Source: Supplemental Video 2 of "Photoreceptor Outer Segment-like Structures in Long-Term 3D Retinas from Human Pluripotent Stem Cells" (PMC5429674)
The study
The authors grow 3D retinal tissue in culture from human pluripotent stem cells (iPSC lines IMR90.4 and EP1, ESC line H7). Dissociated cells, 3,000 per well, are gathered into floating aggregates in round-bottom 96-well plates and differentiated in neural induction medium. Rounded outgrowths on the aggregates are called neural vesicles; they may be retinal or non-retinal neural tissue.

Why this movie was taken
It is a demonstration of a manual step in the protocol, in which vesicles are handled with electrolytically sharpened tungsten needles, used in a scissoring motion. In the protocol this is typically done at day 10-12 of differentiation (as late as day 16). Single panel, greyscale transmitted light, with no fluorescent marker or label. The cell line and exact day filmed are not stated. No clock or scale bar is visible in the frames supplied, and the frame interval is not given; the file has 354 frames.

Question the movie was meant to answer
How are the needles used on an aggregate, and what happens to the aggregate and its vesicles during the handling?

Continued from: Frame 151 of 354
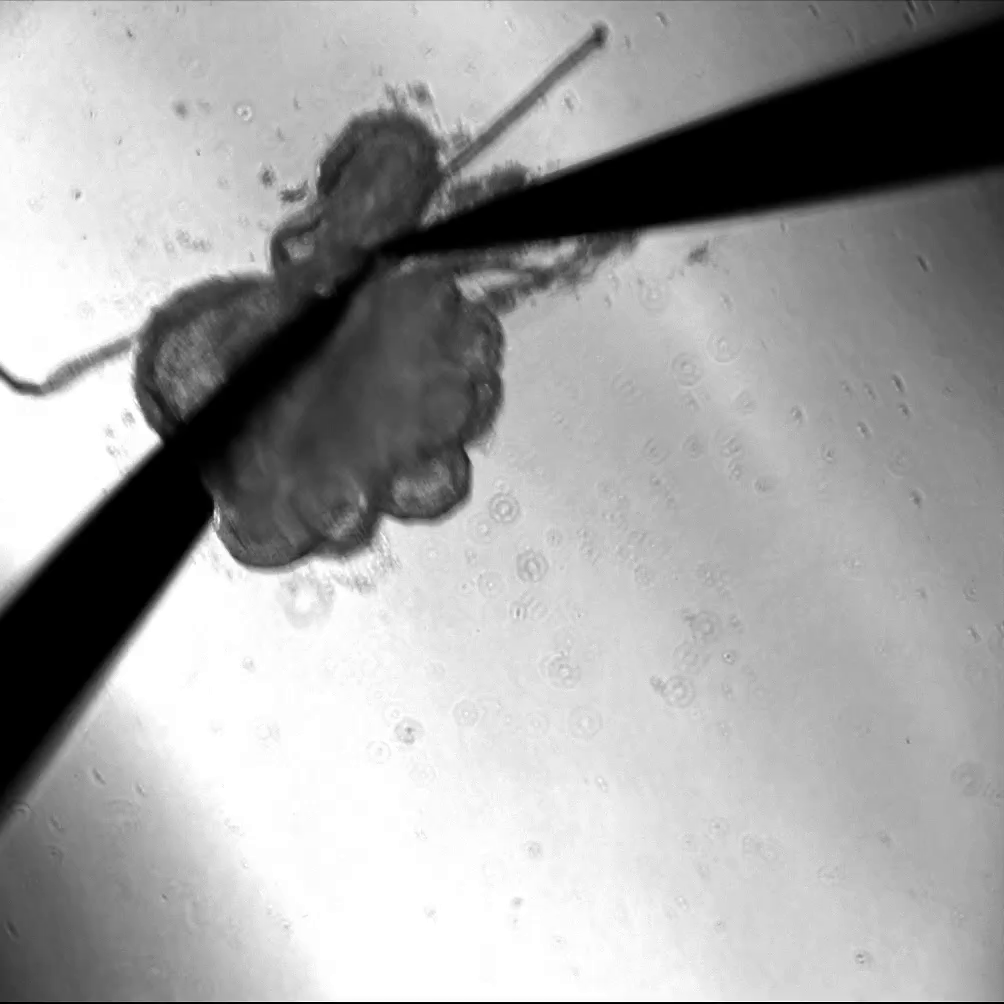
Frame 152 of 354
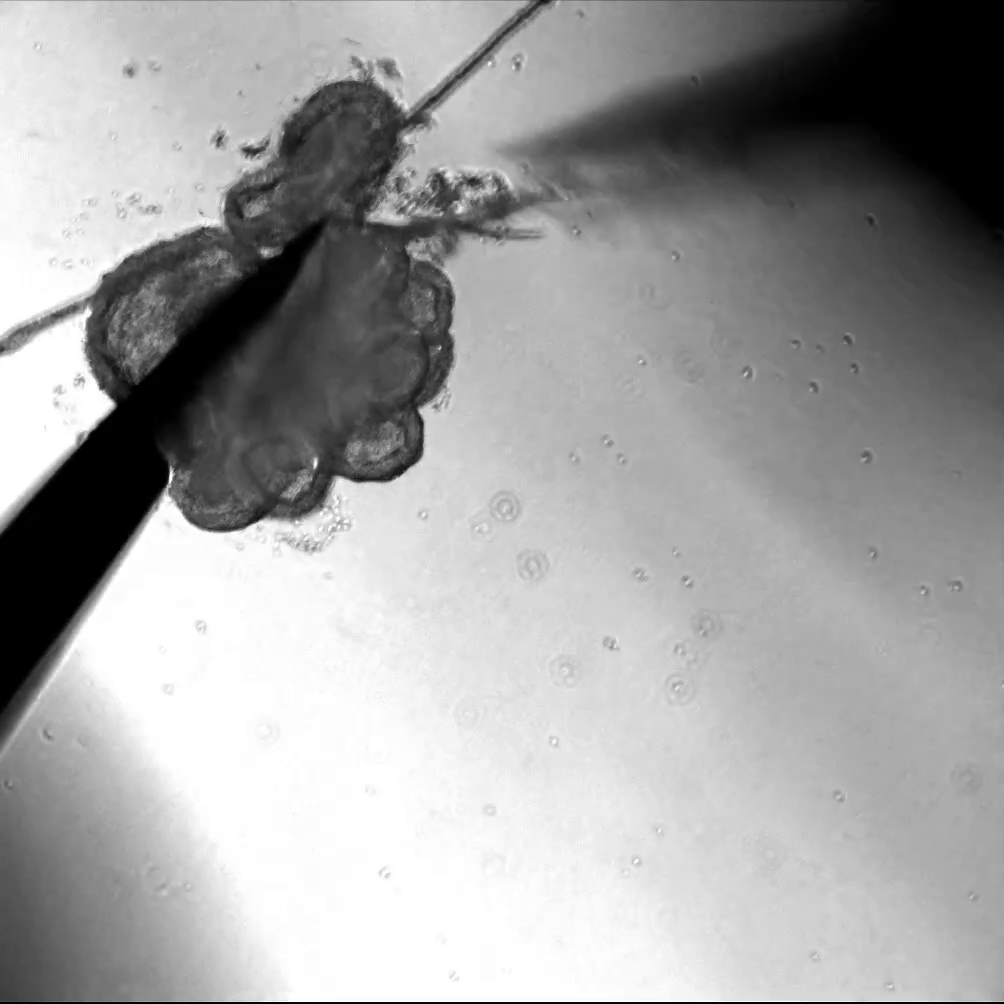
The partly cut vesicle and its small neighbour stay beside the main body as the first needle lifts out of focus and backs away, so the opposing force is released without the pair separating. They still meet the body around the second needle's tip and abut the large dome. Whether a tissue bridge remains or the surfaces merely touch cannot be told, because the shaft covers part of the junction.

The uncovered cut margin carries a granular clump and strands running toward the retreating needle. These are probably dislodged cells held in matrix or released DNA, drawn along by adhesion to the metal. The pair does not follow, so the strands are not pulling it away.

Aggregate, second needle, floor particles and scored lines all shift together, so this is dish movement rather than slipping; the second needle may be pressed against the floor. Now sharper, the dome and outer lobes keep smooth walls around paler interiors, supporting damage confined to the cut.

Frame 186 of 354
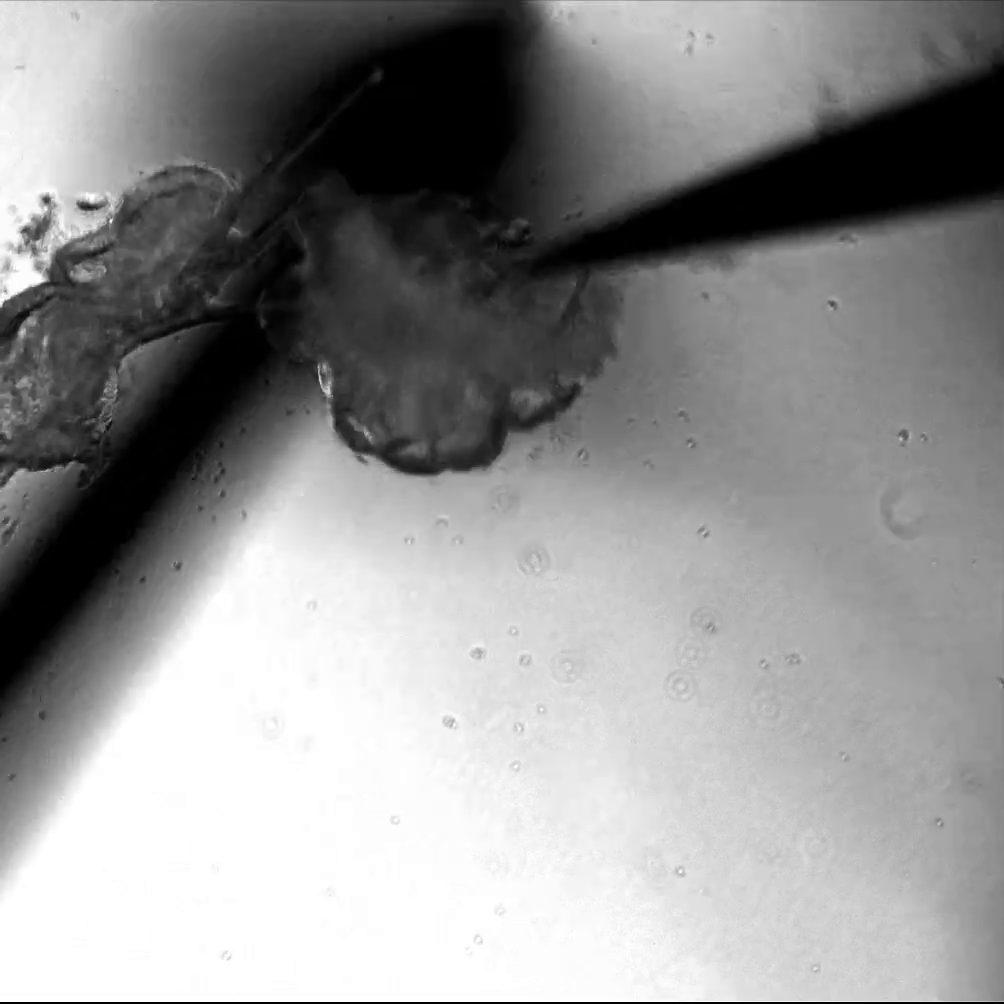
The aggregate now comes apart into two pieces, because the scissoring runs the full length of the shared tissue. As the first needle swings away, soft strands from the cut curve after it, probably matrix, released DNA or drawn-out cells stuck to the metal. It then crosses the second needle beyond the outer lobes and slides along it toward the tip, shearing the tissue between them. Separation follows quickly: the lobed body clings to the first needle and is pulled off, while the partly cut pair barely moves relative to the dish and stays with the large dome, where the second needle lies over them.

Fine lines cross the gap, but they are more likely grooves scored in the dish than stretched tissue. When the gap is widest, a forked one has ends that look free just short of the body, and the body then slides part way back over them. Tissue continuity has therefore probably been lost, although frayed material could still bridge the upper side. Loose particles, probably including shed cells, scatter in the gap.

Cut faces look ragged, but several outer lobes keep smooth margins. The dome is less rounded and partly out of view, so tilting or an opened wall are both possible.

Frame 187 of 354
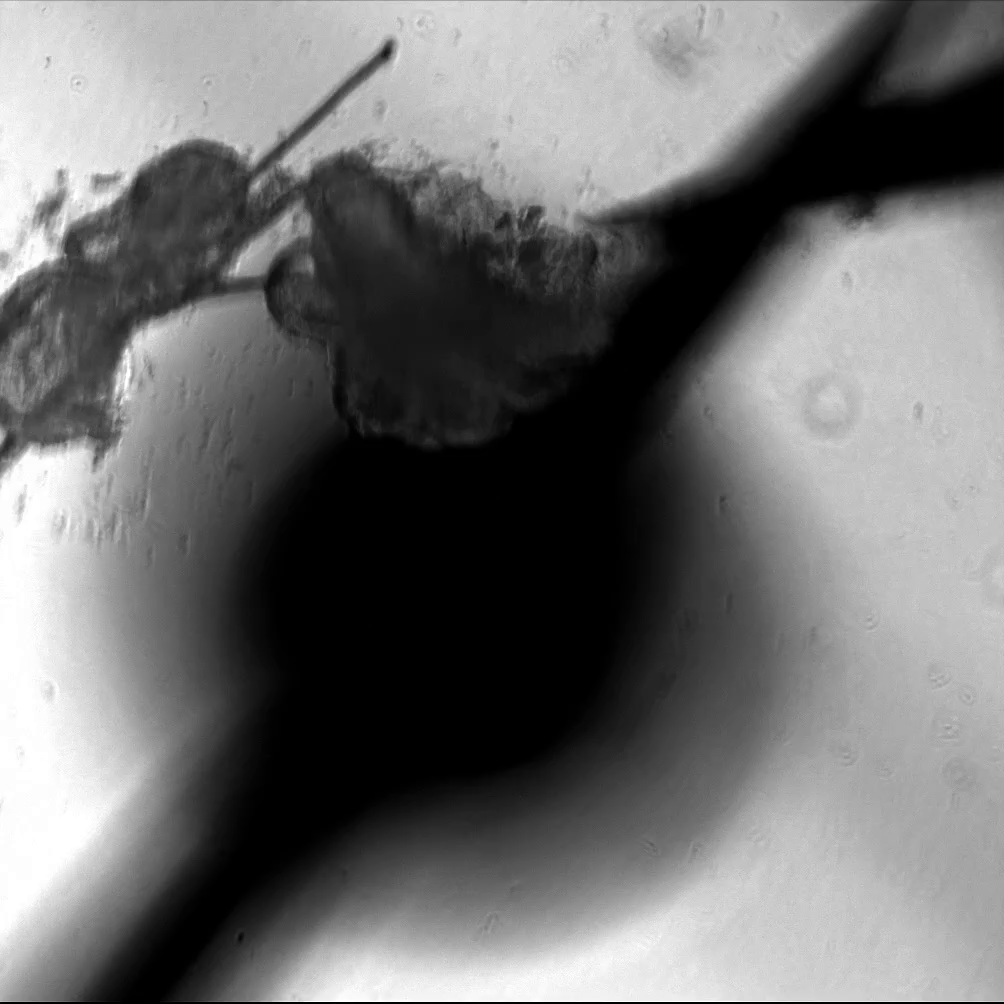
The two pieces stay a constant distance apart, with no further parting. Both shift together while floor particles streak the same way, so the dish moved and the tissue was not measurably stretched.

The narrow lines in the gap, one running to the upper corner of the lobed body and one to a small lobe facing the gap, shift with the dish as well. They sit beside the straight, knob-ended groove that the second needle scored earlier, and are probably further grooves passing under the tissue rather than bridges. Some frayed matrix or cells may still cross at the upper corner.

The needles now cross beyond the body's far flank, which they partly hide, so a new cut there cannot be judged; their path was not captured. The body's exposed upper edge is granular and frayed, probably torn tissue, whereas the small lobe and the partly cut vesicle keep rounded walls. That supports damage concentrated along the cut rather than general collapse.

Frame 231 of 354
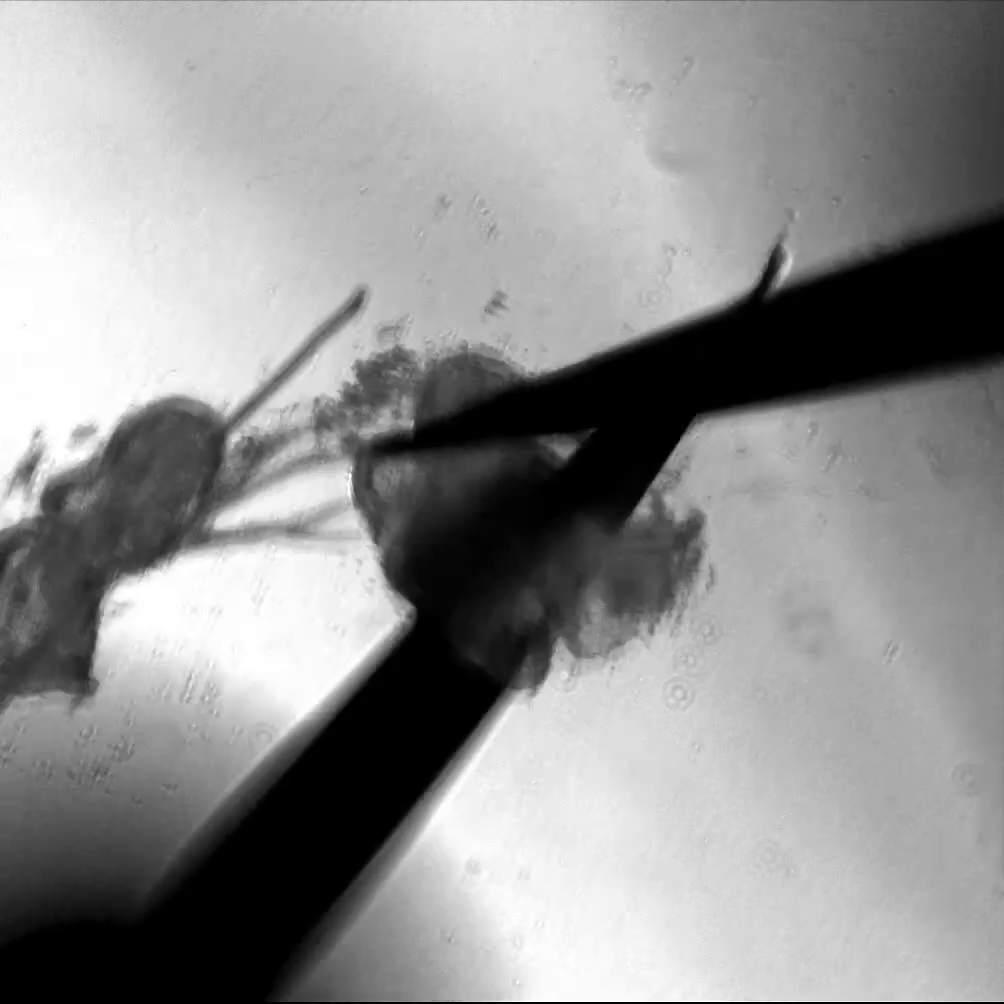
The lobed body is cut again and pushed about as a loose piece, while the dome-bearing piece keeps its shape and moves only with the floor. The first needle passes across the body to emerge below its lobes, then sweeps up through it over the second needle, another scissoring stroke. The body ends straddling the second needle, with a ragged flap beyond the shaft. Whether that flap is severed is hidden by the metal, and partial blending of moments adds doubt.

The gap between the pieces first widens while the first needle draws back, narrows almost to contact when it pushes in again, then reopens quickly until it is wider than the partly cut vesicle. Several curved lines are uncovered as it opens. The lower one keeps its course beside the knob-ended groove wherever the body goes, so the lines are probably grooves and the body moves free of the dome, apart from frayed material that may still bridge the upper side.

Granular clumps near the upper lobe are probably cells and matrix loosened by repeated strokes, yet the body's margin facing the gap remains smooth, so local tearing still fits better than general breakdown.

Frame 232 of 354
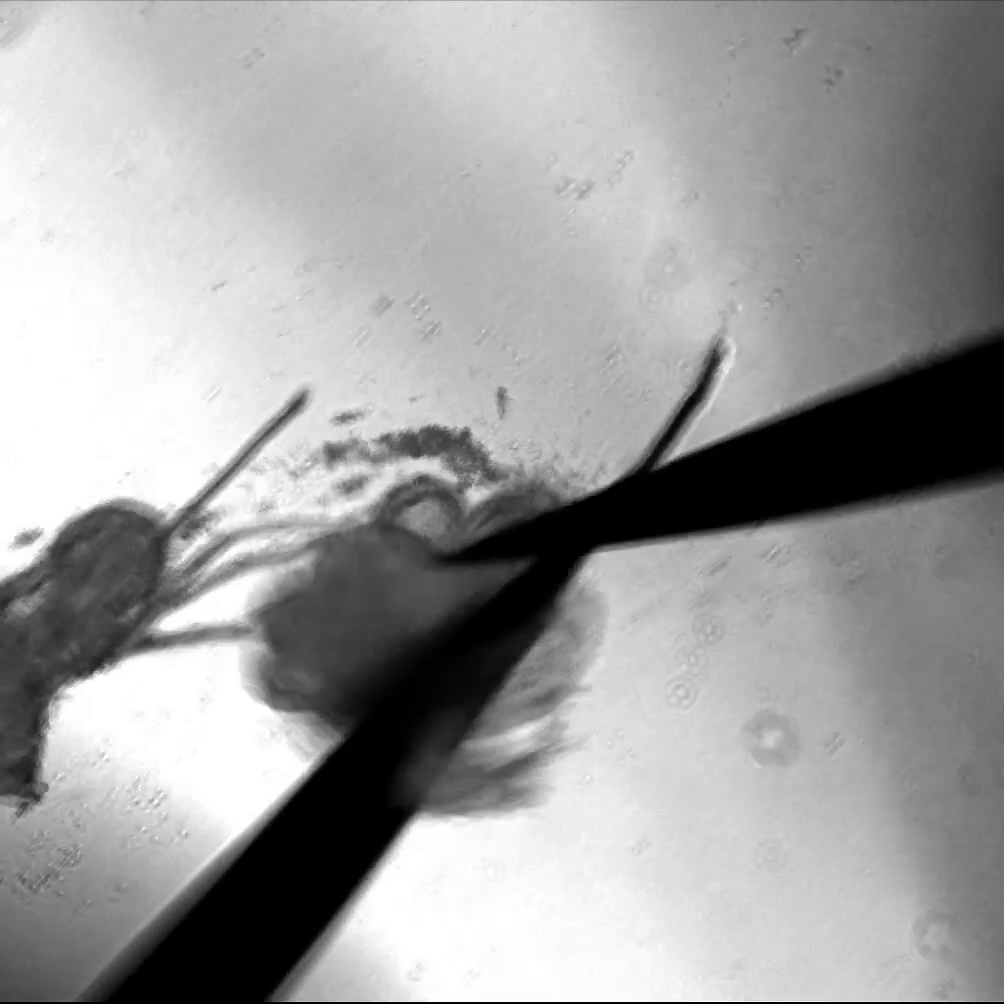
The lobed body has come back toward the dome-bearing piece, and the gap has narrowed to roughly two thirds. The dome-bearing piece, the knob-ended groove and floor particles share one shift, so the dish moved, but the body moved further in the same direction. The first needle drew back along it, probably releasing the body to slide. This jump happens between neighbouring frames, so its path is not captured.

The lines in the gap neither shorten nor go slack: the body simply covers more of the lower one. They are probably grooves beneath the tissue, so the body's return cannot be read as elastic recoil. A pale-centred loop at the body's upper edge could be a curled tissue edge or a small vesicle wall.

Less tissue now lies beyond the second needle's shaft, probably because the body slid or turned across it, and that edge is streaked into bands. The granular material has spread into an arc outside the body, fitting loosened cells or matrix moving more freely than the epithelium.

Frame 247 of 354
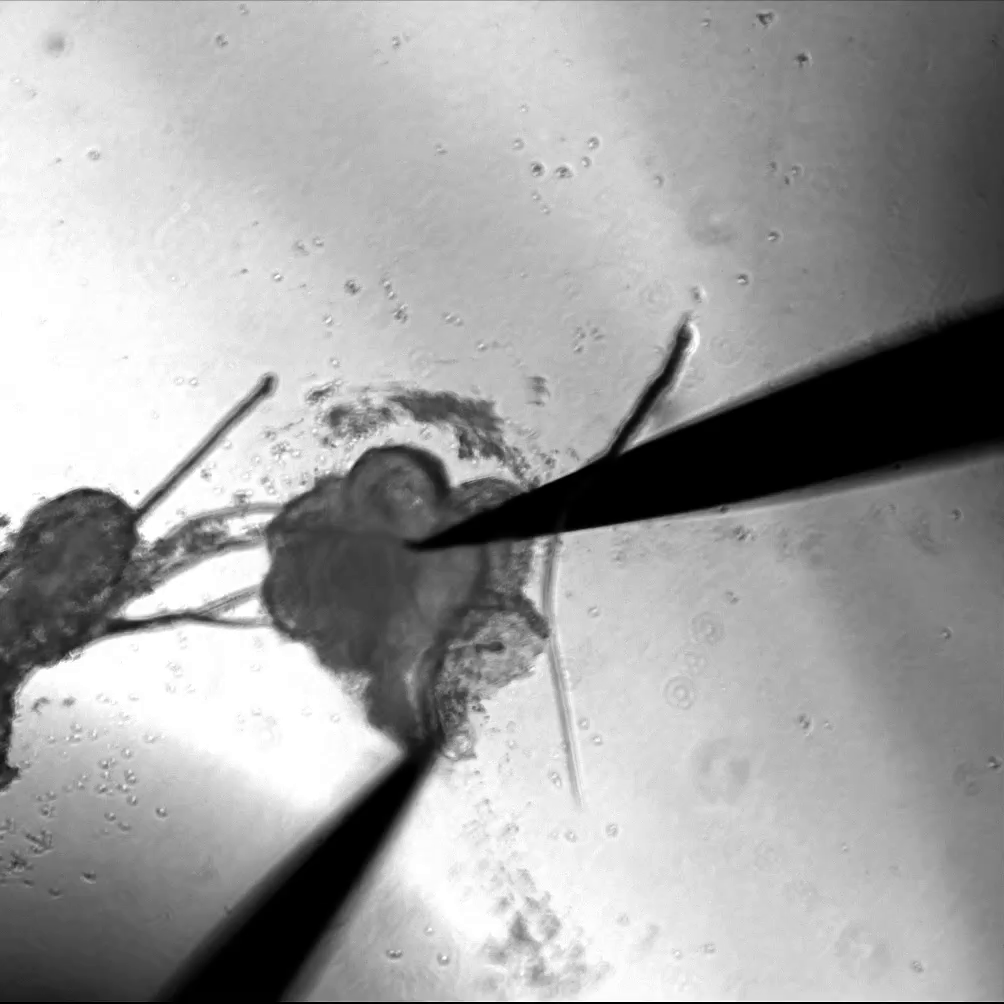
The lobed body remains in one piece along the hidden stroke: as the second needle draws out and lifts, its withdrawal uncovers tissue still joined beneath the shaft, so the ragged flap was not evidently severed. The flap is pale and mottled, perhaps a thinned or opened vesicle wall, and a dark crease separates it from the body without a clear gap.

Beside it, the body tapers into a tail pointing along the needle's exit path. The tail stays extended after the metal leaves, so shear probably rearranged or tore cells there rather than only stretching them elastically. Granular material now lies beyond the flap, probably cells or matrix shed from its frayed edge.

The exit also leaves a long thin line on the floor where the second needle's tip swept, probably another groove. The first needle stays over the body, perhaps pinning it, while the second returns to the tail's end. The gap to the dome-bearing piece widens modestly and uncovers more of the lower groove's fork, which does not move with the tissue.

The loop at the body's upper edge now looks like a small vesicle with a thick rim, so curled tissue is less likely.

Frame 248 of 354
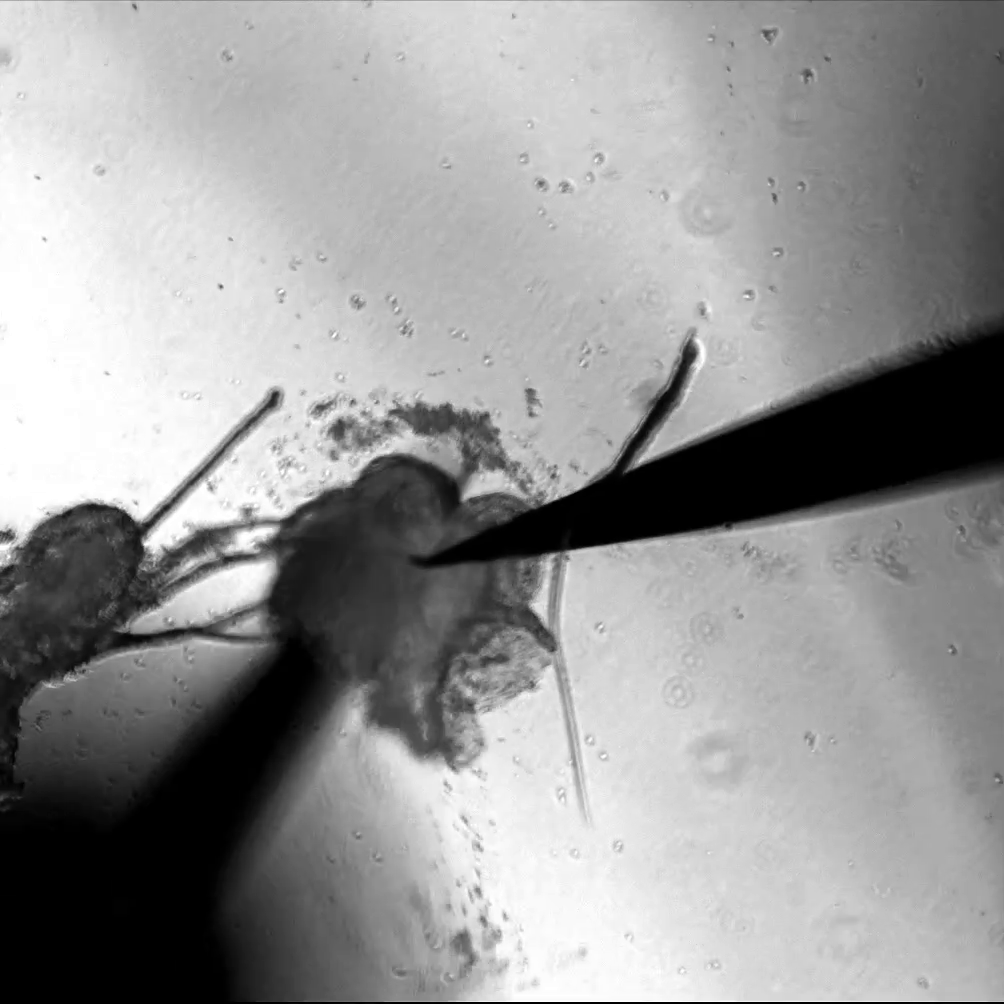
The body's tail keeps its extended shape after the second needle lifts away from its end, with no clear recoil. This supports my view that shear rearranged or tore the tissue rather than just stretching it elastically. The tail's exposed end is ragged, and the mottled flap beside it remains attached, so no new piece has been freed.

Both tissue pieces, the grooves, the floor particles and the first needle's tip share nearly the same small shift. The dish has therefore probably moved again, and the first needle still appears to be holding the body. The gap hardly changes. The second needle, now out of focus, lies over the body's margin facing the gap, but nothing there shows contact or cutting.

Loose granules beyond the tail have drifted toward the second needle's side, probably in flow stirred by its lift. The body's darker, softer look is mostly needle shadow, so it is not evidence of tissue damage.

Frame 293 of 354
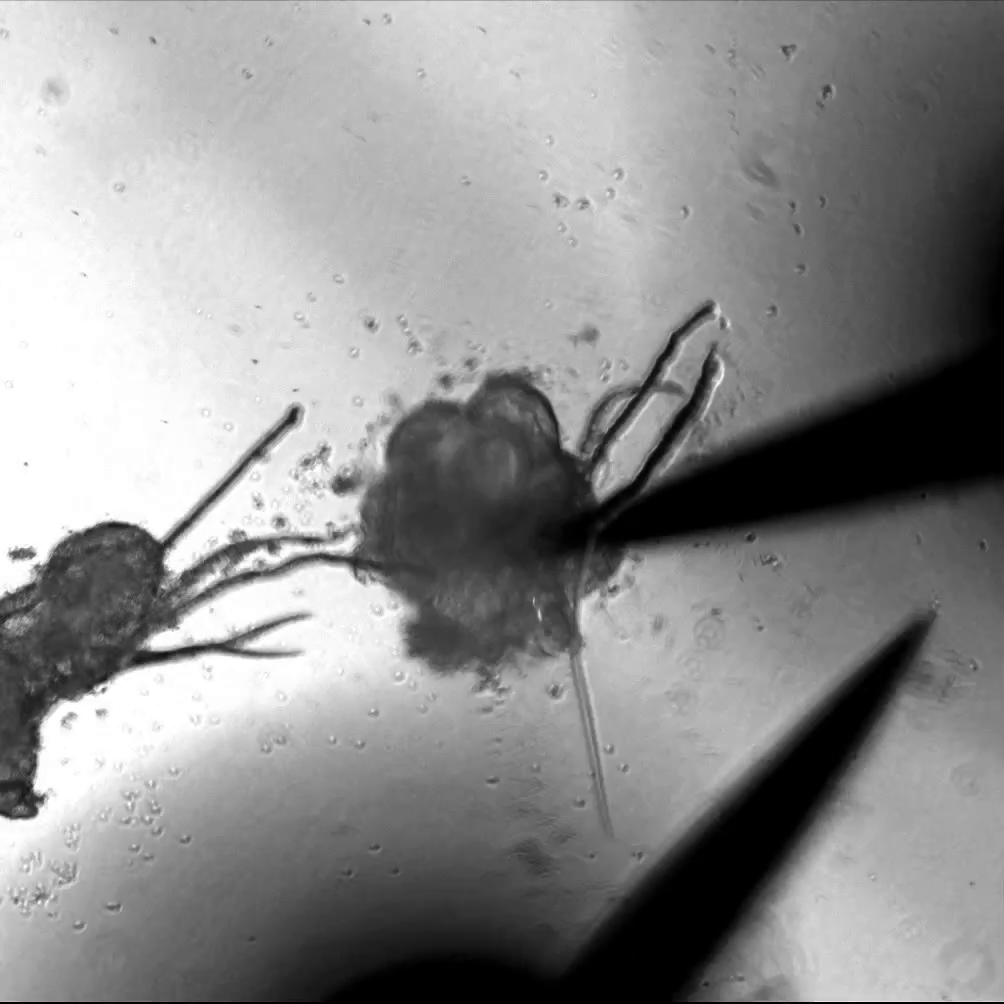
The lobed body is moving away from the dome-bearing piece without dragging it, so most tissue continuity between them has probably gone. The forked groove is uncovered to its free ends, well short of the body, and it keeps the same spacing from the knob-ended groove and the floor particles. A new dark line also appears beyond the body where the second needle's tip had just passed, further evidence that the tips score the dish. Frayed material along the upper lines may still include matrix or cells.

The second needle crosses the body again, and as the first draws back over it the vesicle-bearing part is pushed outward, leaving the tail and flap as ragged tissue about the shaft. The needles cross the body's lower part once more, then the second is withdrawn clear. The torn lower edge remains ragged and adjoining, with no clearly freed vesicle. The first needle sweeps the upper margin and breaks up the granular arc, scattering what are probably loosened cells. Rounded, rimmed vesicles persist there, suggesting that intact neuroepithelium resists this brushing better than the debris does.

